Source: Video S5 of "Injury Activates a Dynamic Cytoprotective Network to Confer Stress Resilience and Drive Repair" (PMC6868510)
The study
The authors wound the epithelium of living Drosophila embryos with a laser, film the repair, and use reporters and genetic manipulation to ask how the tissue copes with stress such as the reactive oxygen species of inflammation.

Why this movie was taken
It belongs to a set of live reporter movies that follow candidate protective pathways around a wound. GstD1 is a glutathione S-transferase involved in detoxification and a known target of the antioxidant regulator Nrf2. Green is a GFP reporter carrying the antioxidant response element of the gstD gene (brighter green means more reporter expression). Magenta is Moesin-mCherry, driven ubiquitously by da-Gal4, marking the epithelium. The label in the frame reads gstD1GFP;da>moe-mch; no other genetic change or drug is indicated. Single panel, one wounded embryo. Frames are 7 min apart; the printed clock runs from 29 to 127 min, presumably counted from wounding (not stated). Scale bar 10 µm according to the video caption.

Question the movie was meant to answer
Does the GstD1 reporter signal change in the epithelium after a laser wound, and if so when and where?

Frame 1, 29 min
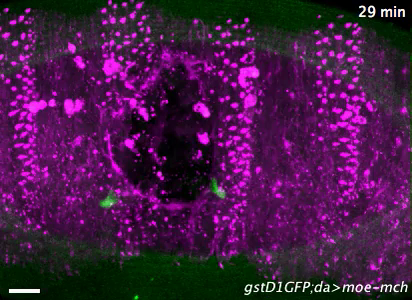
The epidermis of a Drosophila embryo is a single sheet of epithelial cells that seals the body and is now repairing a laser hole. Moesin-mCherry binds cortical F-actin, so it shows both the sheet and its actin-rich structures: the repeated bands of bright points are probably denticle precursors, actin-filled apical protrusions that mark this as the ventral side. In such embryos, leading-edge cells usually close wounds with a contractile actomyosin cable and protrusions, while hemocytes arrive and release reactive oxygen species that could also harm the repairing cells. Nrf2 (CncC in flies) normally answers oxidative stress by binding antioxidant response elements and switching on detoxifying genes such as gstD1. The GFP reporter asks whether epidermal cells do this here.

At 29 min the wound is still wide open, and Moesin is concentrated in a line along parts of its margin, consistent with a cable already assembled. The bright clumps in and around the hole could be cell debris or hemocytes; shape alone does not decide. The surrounding epithelium shows almost no reporter above background. Two isolated cells or bodies near the margin are already GFP-positive; without a pre-wound frame, their signal cannot be attributed to injury. Transcription, translation and GFP maturation would delay any visible response.

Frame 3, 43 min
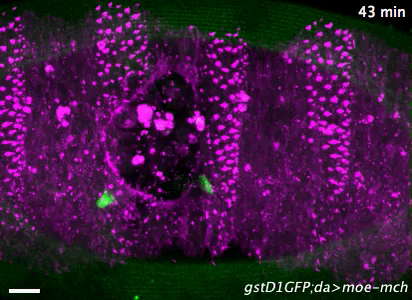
The leading-edge cells are drawing the wound inward while their actin machinery becomes better organised. By 43 min the hole is about an eighth smaller and smoother in outline, and Moesin forms a more continuous line along much of the margin, as expected of a cable joined from cell to cell. The two GFP-positive cells on opposite sides of the wound have moved about 3 µm closer together, suggesting that the surrounding sheet is being pulled in too.

Within the wound, Moesin-rich bodies shift and gather into larger, lobed clumps, while several on the surrounding epithelium shrink or disappear. Hemocytes collecting and engulfing debris could do this, but so could drifting fragments.

The epidermis may be starting its antioxidant response: a very faint, diffuse GFP patch appears beside the margin, within the neighbouring denticle belt, by 36 min and persists at 43 min, at about two to three times the level of epidermis elsewhere. It is weak enough that focus could contribute, and no other epidermis clearly rises. The two GFP-positive cells persist and keep their places among their neighbours, which favours resident cells over migrating hemocytes, although hemocytes do express this reporter in other embryos (PMC10067972). One looks slightly brighter, but focus could explain that.

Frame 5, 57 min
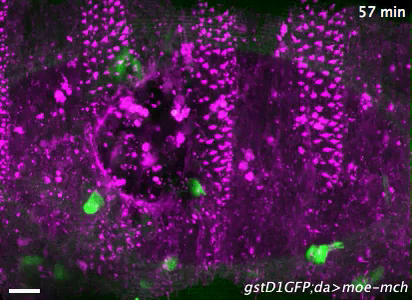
The first local antioxidant response becomes plain beside the wound while the epidermis keeps closing it slowly. The faint patch at the margin, within the neighbouring denticle belt, sharpens by 50 min and is clearly GFP-positive by 57 min. Its stepwise rise fits new gstD reporter expression, plausibly CncC-driven and triggered by wound-derived reactive oxygen species, but the sensor does not identify the trigger; in imaginal discs the same kind of reporter also answers endoplasmic reticulum stress through Xrp1 without CncC (PMC8514241). The rest of the margin remains dim.

Several GFP-positive cells far from the wound, one very bright with a process, appear abruptly by 50 min and then change little. As the visible part of the embryo also shifts, they were probably already expressing GFP and came into focus. That same shift could exaggerate the step in the marginal patch at 50 min and the brightening of the two original cells, but the patch was already faintly visible before it and keeps rising after it.

The hole shortens slightly and keeps its partial Moesin cable, but the two original cells draw no closer, so their earlier convergence is weak evidence of tissue pulling. The Moesin-rich clumps inside keep rearranging, their identity still unresolved.

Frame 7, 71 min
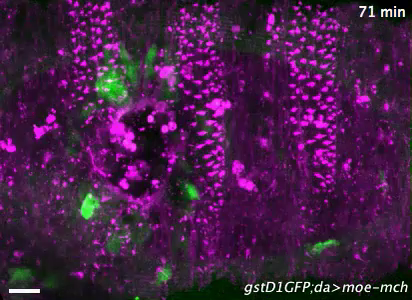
The antioxidant reporter is now rising in several epidermal cells beside the wound, so the response looks regional rather than a single cell's. The marginal patch brightens steadily through 71 min and lies among denticle precursors, supporting an epidermal identity. Elongated cells between the two belts nearest the wound go from barely visible to GFP-positive, and weaker signal appears on other sides of the hole. Epidermis far from the wound stays dim. This local, staggered rise strengthens the case for induction over a focus shift, and onsets spread from about 40 to 70 min suit transcription and GFP maturation. Wound-derived reactive oxygen species acting through CncC remain a plausible cause, untested here.

The leading edge advances faster than before, shrinking the hole's area by about a third, although Moesin along it is now patchier. The two original GFP-positive cells still barely converge as the margin moves inward. They may lie beneath the moving sheet, or sit in it while cells between them and the edge stretch; in other embryonic wounds the front row and several rows behind it elongate towards the hole (PMC3994776). The bright distant cell loses its rounded body, through focus or shape change.

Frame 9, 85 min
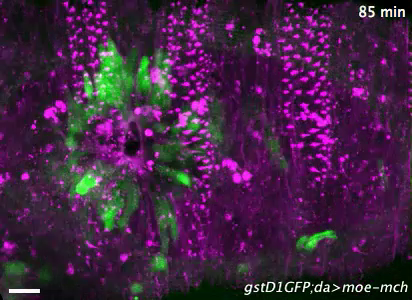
The antioxidant response now surrounds the wound as closure accelerates. GFP rises steadily through 85 min in the first cluster and appears in cells on all other sides, including the denticle belt across the hole, forming an uneven, multicellular halo while most distant epidermis stays dim. One exception is an elongated cell about 45 µm from the closing pore, beside the next denticle belt, which becomes faintly GFP-positive from 78 min. A diffusible wound signal such as hydrogen peroxide, acting on CncC, could pattern the halo. The distant bright cell also brightens, so focus may contribute, but it would not readily produce a wound-centred halo. Cells nearest the hole show less GFP; they may be thinned, masked by Moesin-rich material or responding less.

The leading edges converge quickly, cutting the gap from about 540 to 30 µm² in 14 min and leaving a pore a few micrometres across with a narrow slit beside it, edged by Moesin. The GFP-positive cells elongate towards the pore, consistent with stretching by a cable and protrusions. One original GFP-positive cell now has a weaker tail towards the wound, which favours a place within the stretching sheet over one beneath it. The Moesin-rich clumps have largely left the open gap.

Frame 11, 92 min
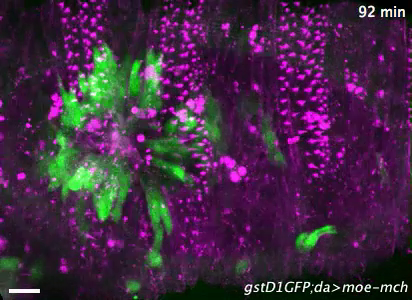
The leading edges have met: by 92 min the pore is gone, and a diffuse Moesin-rich patch occupies its place. Fusing edges probably left this actin as the cable shrank, though an opening too small to resolve or out of focus could remain.

Antioxidant reporter output keeps climbing as the gap seals. GFP rises most in epidermis on the side that was faint at 85 min, linking the two main clusters into a nearly continuous arc. Cells across the wound brighten less and form radial streaks pointing at the closure site, suggesting they remain stretched. The halo gains intensity more than reach, staying within roughly 30 µm apart from one streak that extends to about 40 µm, as expected if cells exposed earlier are still accumulating stable GFP; continued signalling is equally possible. The closure site stays GFP-poor.

The elongated cell about 45 µm away, only faint at 85 min, also brightens clearly while the epidermis around it stays dark, so it is probably an outlying responder; focus could still exaggerate its rise. The original GFP-positive cell with the tail now resembles its stretched neighbours, as expected of a cell within the sheet.

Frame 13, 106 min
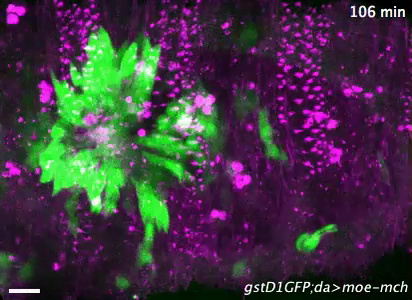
The repaired epidermis keeps building antioxidant reporter output after the gap has sealed, so closure does not end the response within this window. By 99 min GFP has filled in the arc on one flank of the wound, and by 106 min the opposite cells follow, merging into a bright, nearly continuous rosette. The very bright distant cell hardly changes and the dark epidermis between the distant belts stays flat, which argues against a general gain or focus effect. The elongated cell about 45 µm away does keep rising, and a weaker cell beside it becomes visible, so the response has scattered members outside the rosette. Stable GFP made from existing transcripts could account for much of the rise, as could ongoing CncC activity.

The halo still gains mainly in intensity, reaching only slightly farther. Its jagged outer edge follows cell outlines, with bright cells directly abutting dim ones, as if each cell must pass a threshold of signal or competence. One wedge beside the closure site stays dark.

No hole reopens. The Moesin-rich patch becomes more compact, perhaps as leftover cable actin disassembles, and GFP now overlaps it. That favours delayed or masked expression in the innermost cells over a failure to respond, although out-of-focus light could contribute.

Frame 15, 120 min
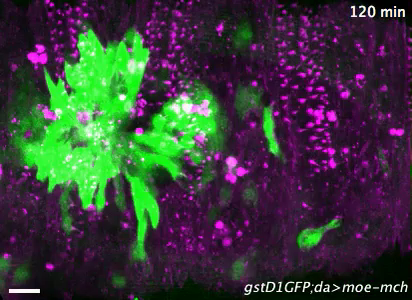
The antioxidant response is filling in from within: epidermal cells up to the closure site are now GFP-positive, while the bright border of the rosette stays with the same cells. By 113 min the Moesin-rich patch has broken into fine points, and by 120 min GFP fills much of the space around them. This supports delayed or masked expression in the innermost cells. It also suggests that leftover closure actin is being dismantled or remodelled, although Moesin signal dims across the whole epidermis as well.

The cells of the denticle belt across the wound, which had lagged, brighten into a nearly solid patch. Beyond the rosette, the elongated cell about 45 µm away becomes strongly GFP-positive, the weaker cell beside it and a further isolated cell also brighten, and dim GFP emerges in epidermis bordering one flank. The very bright cell seen since 50 min stays level, so this is not a general brightening: the rise is centred on the wound but has scattered outliers. Continued CncC activity and accumulation of stable GFP still cannot be separated, and near-saturated signal may hide further increases.

The dark wedge persists. Its outer part carries in-focus denticle precursors without GFP, so those cells probably respond weakly or not at all; its tip lacks both markers and may lie out of focus. The responding cells stay elongated towards the closure site, so the sealed epidermis has not yet regained its original cell shapes.

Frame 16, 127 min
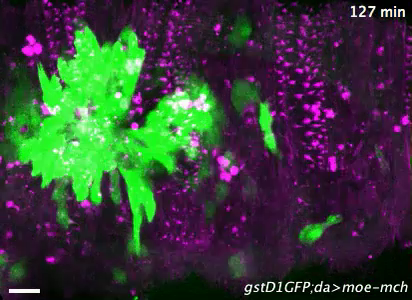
The sealed epidermis is still adding antioxidant reporter output, now mostly by filling the remaining gaps. By 127 min GFP has risen in the dim patches beside the closure site and between the stretched cells across it, joining those cells into a broader sheet. Most leftover Moesin points now overlap GFP, further supporting delayed or masked expression in the innermost cells. The display is close to saturation, so any levelling-off in the brightest cells would be hidden.

The bright border of the rosette stays with the same cells, but it is not the limit of the response: dim GFP persists just outside one flank, and the elongated cell about 45 µm away and its weaker neighbour are brighter than before. The very bright distant cell does not rise and most distant epidermis stays dark, so the response is still centred on the wound. The dark wedge narrows near its tip, but its denticle-bearing outer part still lacks GFP, as expected of cells that respond weakly or not at all.

Overall, gstD reporter expression rises around the wound, faintly from about 40 min and in many cells from about 70 min, during closure, and outlasts it. Wound-derived reactive oxygen species activating CncC could explain this, but testing it would require blocking each. Protection itself is not measured here.

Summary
Embryonic epidermal cells repair a laser hole by drawing their leading edges together, and those around it switch on a detoxification reporter. At 29 min the hole is wide (about 1,100 µm²), and Moesin lines parts of its margin, consistent with an actomyosin cable. Closure is slow until about 57 min and then speeds up: only a small pore and slit remain at 85 min, and the gap looks sealed by 92 min. Leftover Moesin at the closure site then breaks into fine points by 113–120 min.

GstD reporter output starts near background, apart from two GFP-positive cells by the wound. A marginal patch is faintly visible by 36–43 min and clear by 50–57 min, several neighbouring cells follow by 71 min, and an uneven halo surrounds the wound by 85 min. GFP keeps rising after sealing, forming a rosette by 106 min that fills inward through 127 min. In other work, CncC (fly Nrf2) activates gstD under oxidative stress, and the hydrogen peroxide-producing enzyme Duox is needed for other epidermal wound reporters (PMC3248467). Wound-derived reactive oxygen species probably act this way here, but neither they nor CncC was measured, and gstD reporters can also answer endoplasmic reticulum stress without CncC (PMC8514241).

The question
Yes: gstD reporter signal rises strongly in epidermis around the wound. The movie answers where clearly and when partly. Little epidermal signal is visible at 29 min; a faint local rise appears by 36–43 min, a clear one by 50–57 min, a multicellular response at 71 min, a surrounding halo at 85 min and a near-saturated rosette at 106–127 min. The main response stays within roughly 30–40 µm of the closure site, with a few outlying cells to about 45 µm, and outlasts closure. GFP production and maturation delay the readout, so transcription probably began before the first faint signal. Without a pre-wound frame or unwounded control, and with focus shifting, wound causation rests on the wound-centred pattern; most distant epidermis stays flat throughout, which argues against a change in gain. A companion movie of this study shows a similar wound-centred rise, over a similar time, with an antioxidant-response-element reporter in another embryo. This movie's one embryo shows neither CncC dependence, the trigger nor protection.

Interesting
1. Bright cells directly abut dim ones at a jagged border that stays with the same cells after 92 min, and one denticle-bearing wedge stays dark. Yet an elongated cell about 45 µm away brightens progressively from 78 to 127 min, with dark epidermis between. Cells may need to pass a threshold of signal or competence that is not set by distance alone. The pattern is clear; the mechanism is a guess. Varying wound size, lowering hydrogen peroxide production and co-imaging a peroxide sensor would test it.

2. Cells nearest the closure site become GFP-positive last, by 120–127 min. Damage, thinning or closure work might delay their expression, or Moesin-rich material might mask them. I am moderately sure of the lag. Single-cell tracking in z-stacks and nascent gstD transcript imaging would separate these.

3. Some isolated cells carry GFP independently of the halo: two by the wound at 29 min and several far away, including a very bright one that stays nearly level after 92 min. They may be cell types with high basal antioxidant activity; embryonic hemocytes express this reporter in other work (PMC10067972), though these cells do not visibly migrate. Focus makes their brightness changes uncertain. Pre-wound imaging, unwounded embryos and cell-type markers would identify them.

